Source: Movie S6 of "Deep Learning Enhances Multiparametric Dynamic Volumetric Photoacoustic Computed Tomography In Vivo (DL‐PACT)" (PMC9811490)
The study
The authors image live animals and humans with a 1024-element hemispherical ultrasound array that detects sound waves produced when tissue absorbs laser pulses. They test a 3D neural network, trained on rat volumes, that takes images from a 256-element subset as input.

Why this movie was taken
It belongs to the cardiac recordings in anaesthetised Sprague Dawley rats. No dye is mentioned for this experiment. Three panels show maximum amplitude projections of the heart region: left, full view (all 1024 elements, 5 Hz); middle, cluster view (256 elements, 20 Hz); right, network prediction from the cluster view (20 Hz). Colour is normalised photoacoustic amplitude, dark blue (minimum) to yellow (maximum). Each panel has a clock in seconds; the first frame reads 0.20, 0.05 and 0.05 s, the last 52.00 s. No scale bar; system field of view about 12.8 mm. Identification rests on the caption and labels; a kidney movie was also made at 20 Hz.

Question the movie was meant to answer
How do vessel detail and signal changes over time in the heart region compare between the three views?

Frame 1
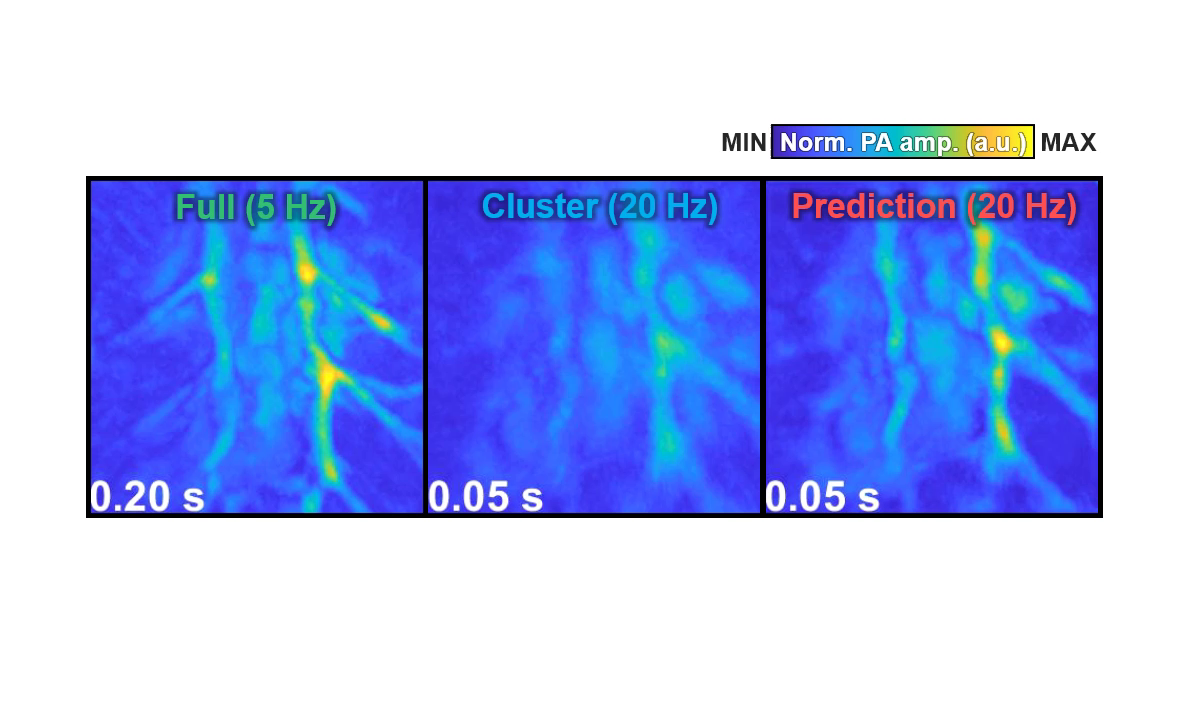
Haemoglobin in red blood cells probably supplies most of the contrast in this living rat chest: it absorbs the laser pulse, warms and expands slightly, and emits ultrasound, so blood-filled vessels stand out without dye. Two roughly parallel trunks run through the field, and the stronger one gives off several oblique branches. This layout would fit the internal thoracic vessels beside the sternum with their intercostal branches, though that is my inference. The patchy, weaker signal between them could be deeper blood, perhaps in the heart, but a projection collapses depth and cannot settle this.

In anaesthetised rats the heart usually beats about 5 to 7 times per second and breathing is near once per second. Each beat moves the heart wall and changes chamber blood volume, while breathing shifts the chest wall. Sampling at 5 Hz is too slow to follow individual beats; 20 Hz could give about three or four samples per beat.

At the start, both trunks are blood-filled and continuous in the full view. With 256 elements the same anatomy is faint and blurred, and the network restores the trunks but leaves some side branches weaker or missing. One frame cannot reveal cardiac phase, flow or oxygenation.

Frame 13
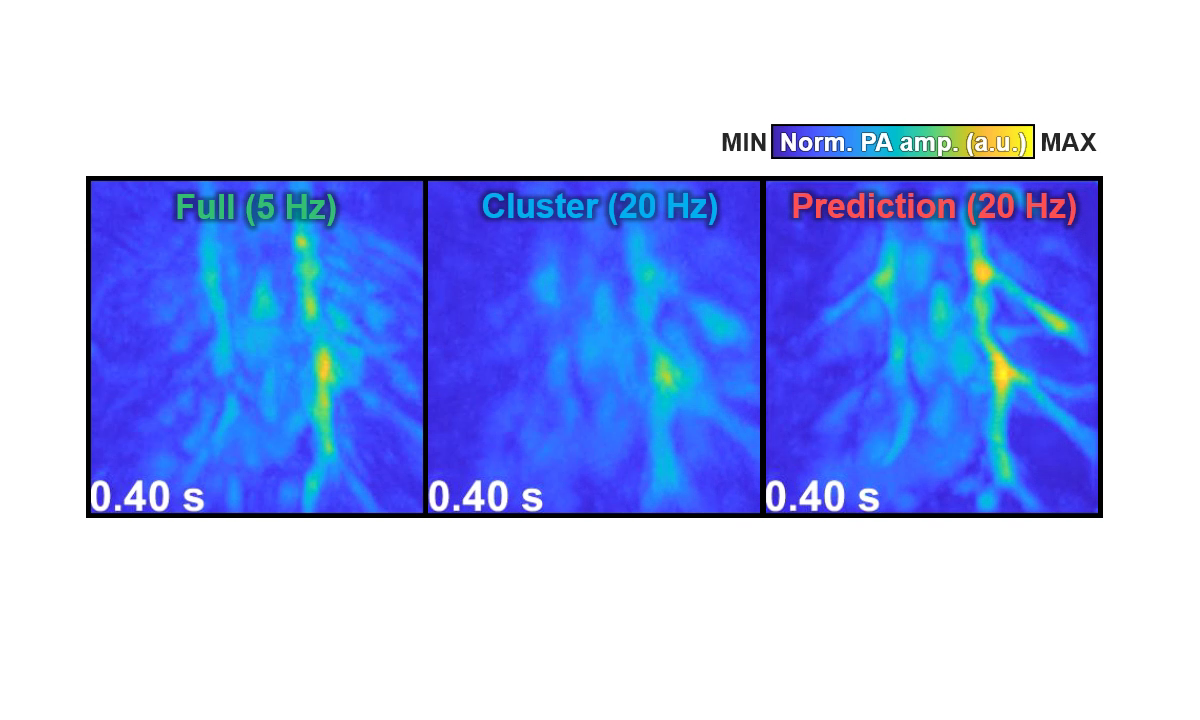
The chest wall has probably just shifted in a breath, carrying its blood-filled vessels with it. In the prediction, the main branch junction on the stronger trunk holds its place to 0.10 s, is about halfway through a slide along the trunk's long axis by 0.20 s, reaches its new position by 0.30 s and stays there to 0.40 s. The slide covers about 1.2 mm if the panel spans the whole 12.8 mm field. The blurred cluster input shows the same shift, so the network did not invent it. A quick move followed by a pause fits breathing better than dilation or single heartbeats, though 0.4 s cannot prove it.

The side branches sharpen as the vessels settle, which need not mean more blood. Their earlier weakness in the prediction was therefore not a fixed loss.

The full view does the reverse: branches smear and the weaker trunk breaks up. If each full volume combines four successive 256-element acquisitions, as the rates suggest, motion between them would misalign the vessels. Its sharp 0.20 s volume already matches the later prediction, so the clocks may not be exactly synchronised.

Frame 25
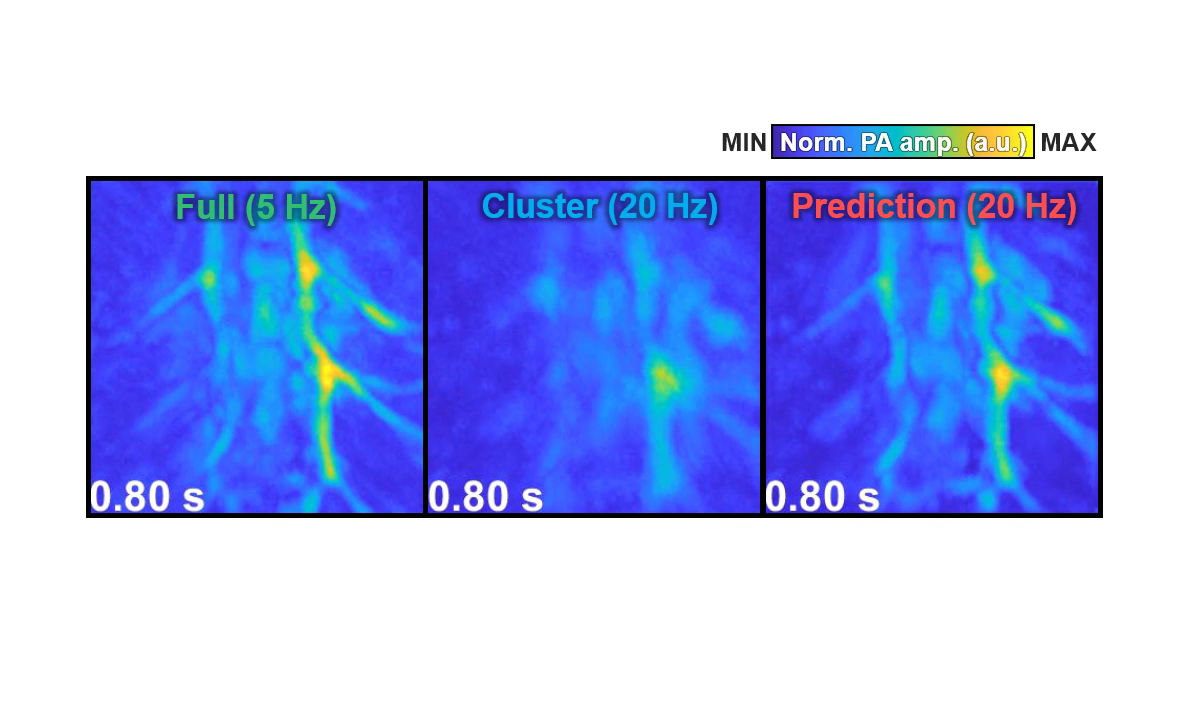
The chest wall has probably entered the quiet pause between breaths: from 0.40 to 0.80 s, both branch junctions of the stronger trunk hold their place in the prediction. The full view shows a brief excursion. At 0.60 s its vessels are sharp and shifted together along the trunk's long axis, and at 0.80 s they are back at the position held in the prediction. Unchanged branching during this shift fits tissue carried as a unit better than vessel dilation. A short excursion and a longer rest strengthen the breathing reading.

The smear at 0.40 s in the full view was therefore probably the outward movement, whereas the prediction was settling towards rest just before then. As the full view is displaced while the prediction rests, the two clocks are probably offset by a few tenths of a second, or show different breaths.

With the trunks still, the patches between them keep changing shape. Beating heart blood is possible, but reconstruction variation could do the same.

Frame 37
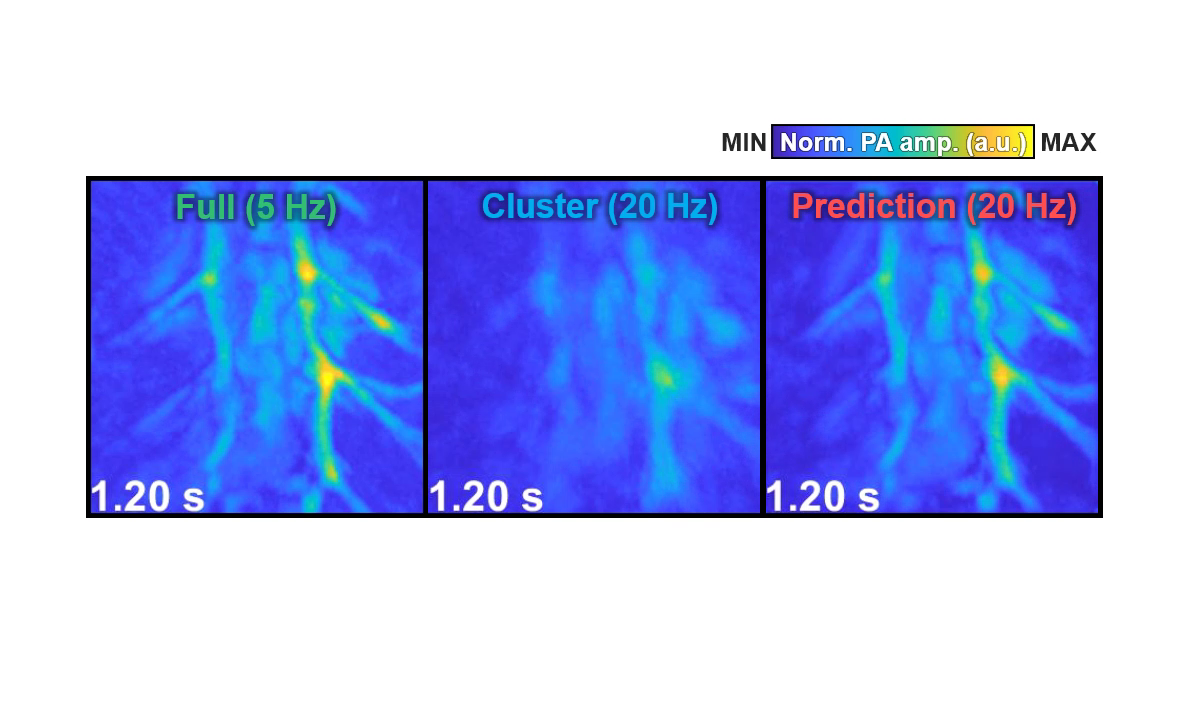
The chest wall is still resting between breaths: both branch junctions of the stronger trunk keep their place in the prediction from 0.80 to 1.20 s, and the full view is equally still. With no shift seen since about 0.30 s, a full cycle, if this is breathing, probably lasts about a second or longer.

Deeper tissue is probably moving with the heartbeat meanwhile. In the prediction, an extra patch beside the stronger trunk appears at 0.90 s, the 0.80 s pattern partly returns at 1.00 s, and the patches change again at 1.10 and once more at 1.20 s. A near-repeat after 0.2 s that then breaks down would suit a beat somewhat faster than five per second.

The cluster input's main junction also weakens at 0.90 s, recovers at 1.00 s and fades again, although the trunk is motionless. A rotation of four 256-element subsets would not explain this: at 0.80, 1.00 and 1.20 s it would be back on the same subset, yet the junction brightens and then fades. Deeper signal blurred into the junction is a more likely cause, but so few samples cannot establish a pulse.

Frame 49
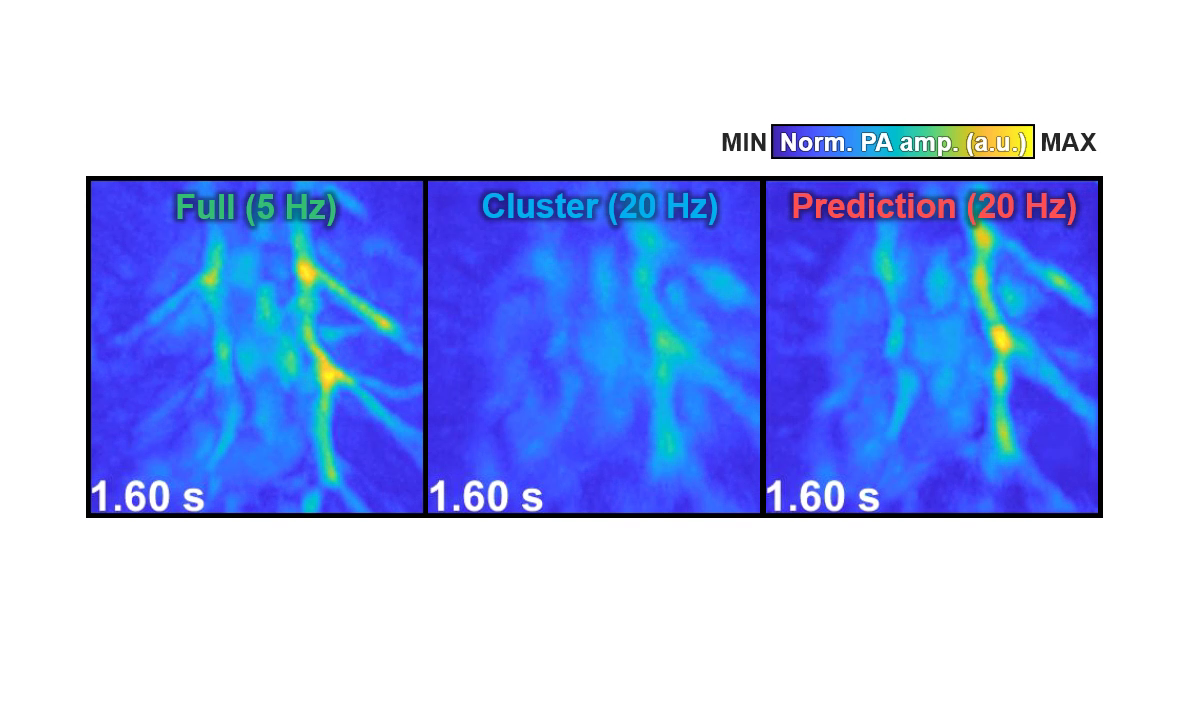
The chest wall has probably begun its next breath, ending a rest of just over a second. In the prediction, the stronger trunk's branch junctions hold still until 1.40 s, shift together along the trunk by 1.50 s and edge slightly further by 1.60 s. The blurred cluster input moves the same way. A quick shift after a long pause strengthens the breathing reading. Adding the displaced phase at the start gives a cycle of at least about 1.3 s, so roughly 45 breaths per minute or fewer, plausible under anaesthesia.

While displaced, the stronger trunk becomes brighter and beaded, and the weaker trunk breaks up. Changed depth, light delivery or detection angle, or imperfect reconstruction, could cause this without either vessel filling or emptying. The patches between them also change, but with tissue moving they cannot be read as a heartbeat.

The full view remains at rest at 1.60 s, again suggesting that it lags the prediction.

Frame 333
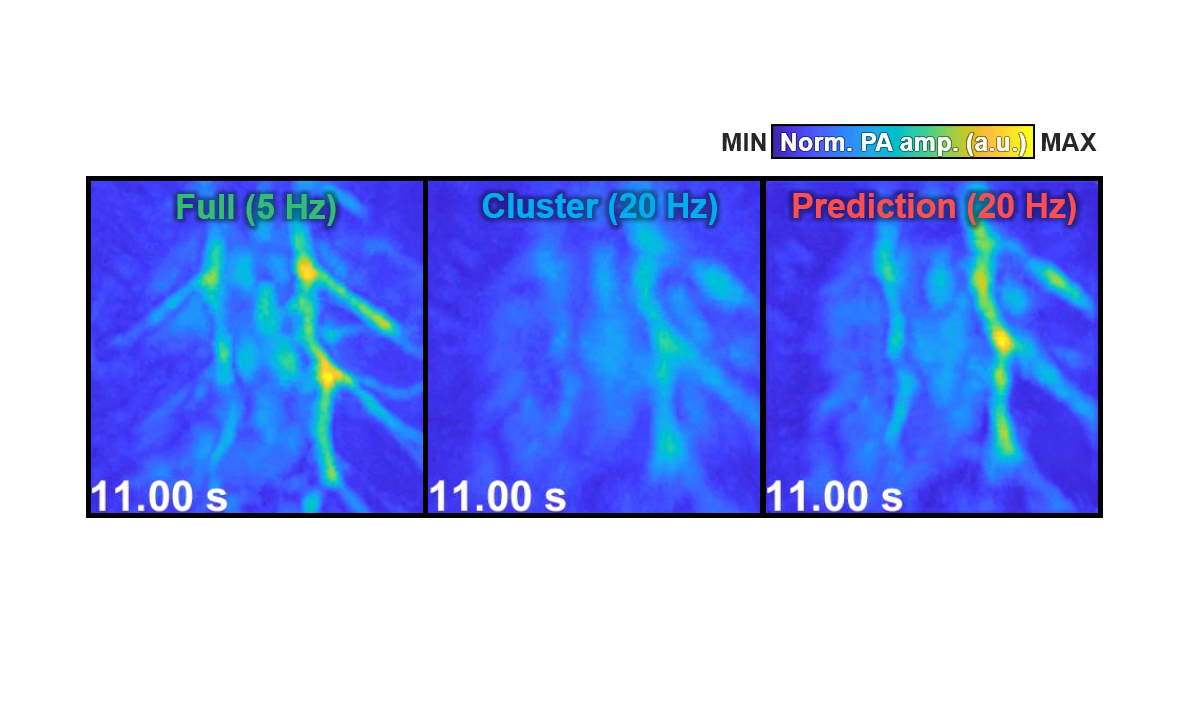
The rat is breathing slowly and steadily, and each breath carries the chest-wall vessels out and back to almost the same place. In the prediction, the stronger trunk's junctions are displaced at 9.45 s, back at rest by 9.65 s, still at rest at 10.60 s and displaced again at 10.80 to 11.00 s. There are six breaths since the one at 1.60 s, about 1.55 s apart or 39 per minute. This regular timing makes breathing the best explanation and is far too slow for the heart.

A second, faster rhythm runs through the rests. With the trunks still, the deeper patches and the cluster input's main junction rise and fall about 5.8 times per second, or 350 per minute. That is a normal anaesthetised rat heart rate and not the exact five per second that rotating detector subsets would give, so it is very probably the heartbeat.

At 11.00 s the anatomy nearly matches 1.60 s, with no clear drift or lasting loss of vessel filling. The weaker trunk's oblique branch fades with displacement in the prediction and returns at rest, but the full view's displaced 10.00 s volume keeps it. The fading is therefore probably lost detail in the 256-element prediction, not the vessel emptying.

The full view lags by about 0.6 s, slightly more than at the start.

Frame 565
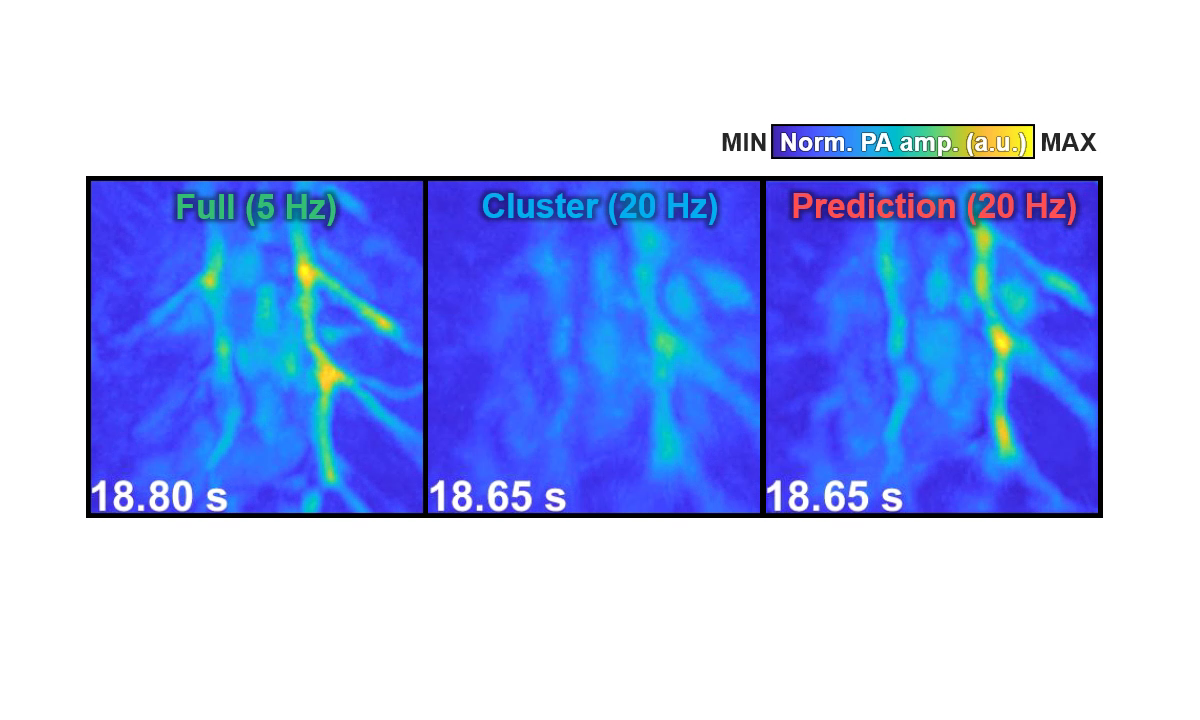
The rat's breathing keeps its rhythm, its heart beats on beneath, and the chest-wall vessels look essentially unchanged. In the prediction, the stronger trunk's junctions are displaced at 17.05 to 17.25 s, rest from 17.45 to 18.45 s and are displaced again at 18.65 s. There are five breaths since 11.00 s at about 1.55 s each, or 39 per minute. In matching displaced phases, both trunks have nearly the same course and strength, so there is no sign of lasting filling, emptying or postural drift.

Between the trunks, the deeper patches split into distinct spots at 17.65 to 17.85 s, then merge by 18.05 s, while the trunks stay still. Across the rests the patches keep cycling about 5.9 times per second, the same rhythm as before. The full view shows the deeper changes too: the patch beside the stronger trunk is strong at 12.20 s, weak at 14.20 s and strong again at 18.80 s, so neither the network nor a partial detector view creates them. Its resting volumes at 11.00 and 18.80 s look broadly alike, probably because they caught similar phases of the beat.

The full view now returns to rest about 0.75 s after the prediction, so its lag is probably growing; the clocks may differ or the recordings may be separate.

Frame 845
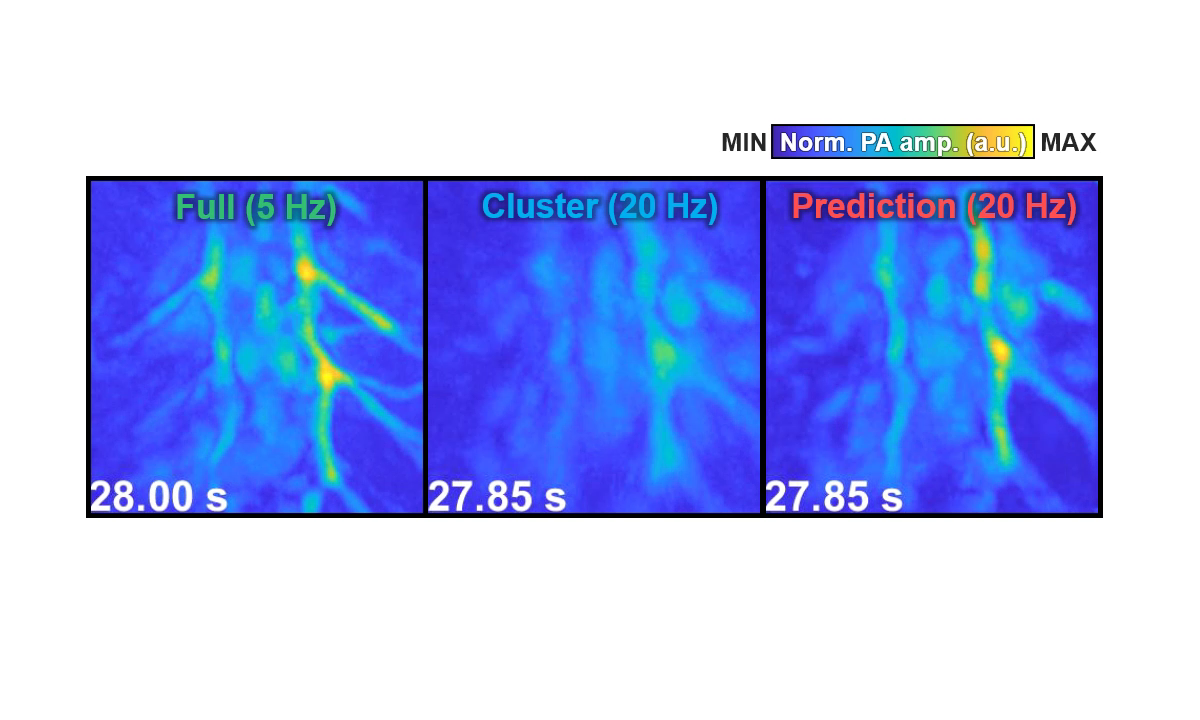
The rat keeps breathing slowly, and its chest-wall vessels have neither drifted nor clearly gained or lost filling. In the prediction, the stronger trunk's junctions shift at 26.45 s, are nearly back by 26.65 s, rest through 27.65 s and shift again at 27.85 s. There are six breaths since 18.65 s, about 1.55 s each or 39 per minute. The full view's two resting volumes share almost the same vessel layout, while the deeper patches between the trunks differ slightly.

During the rest, the cluster input's main junction fades and brightens again while the trunk stays still. Over all the rests since 18.65 s it does so about 5.9 times per second, together with the patches, so the heartbeat explains it better than slow venous filling. The junction itself changes only a little in the full view and prediction. Pulsing deeper signal that the blurred cluster view cannot separate from the vessel is therefore a more likely cause than a pulse in the vessel's own filling.

The full view now returns about 0.95 s after the prediction, so slightly different breathing rates in separate recordings are plausible.

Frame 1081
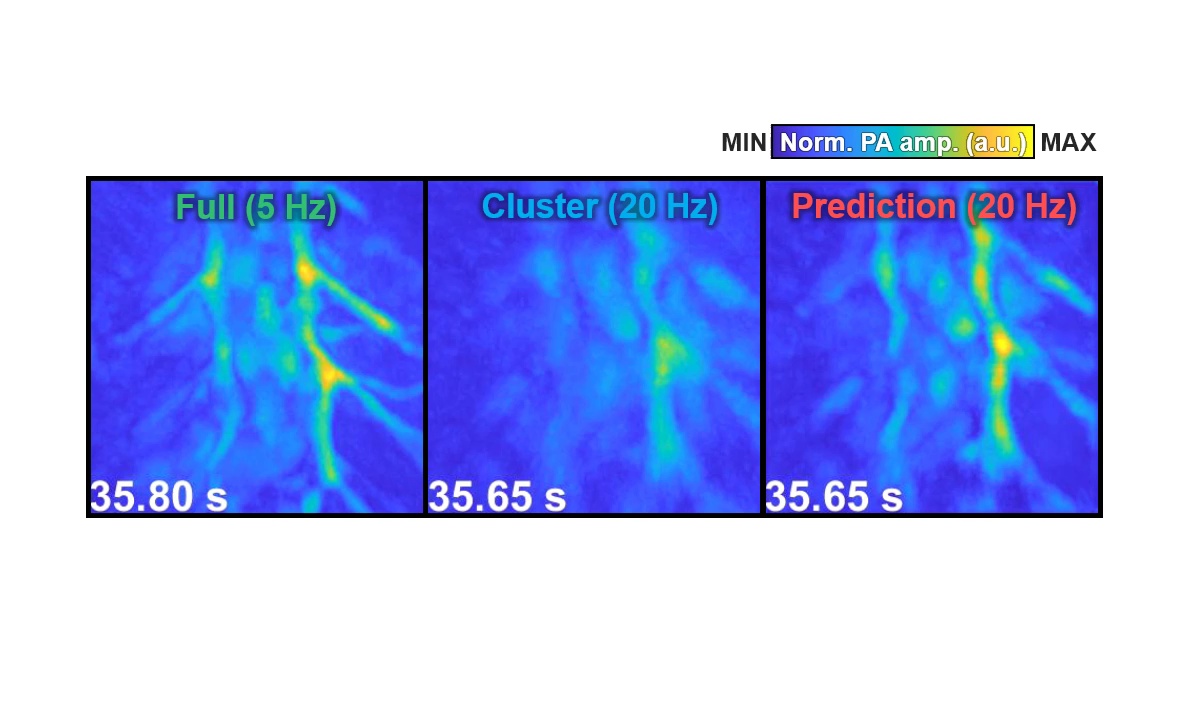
The rat still breathes at the same slow rate, and its chest-wall vessels show no lasting change in course or filling. In the prediction, the stronger trunk's junctions settle by 34.50 s, rest through 35.45 s and are displaced again at 35.65 s. This fits five breaths since 27.85 s, about 1.56 s each or 38 to 39 per minute. The full view's resting volumes at 28.00 and 35.80 s nearly coincide.

At 34.10 and 35.65 s, one breath apart, the spots between the trunks and the stronger trunk's beading almost repeat. These samples are 31 apart, so a four-subset rotation would not return to the same subset, which weakens that explanation. Chest position and heart phase both nearly recur, because the patches still cycle about 5.9 times per second and one breath then spans about nine beats. The repeat alone cannot separate the two, but the cycling at rest, with the trunks motionless, must come from something other than breathing, very probably the heart.

The full view returns about 1.1 s after the prediction, so the lag still grows, as expected from separate recordings or differing clocks.

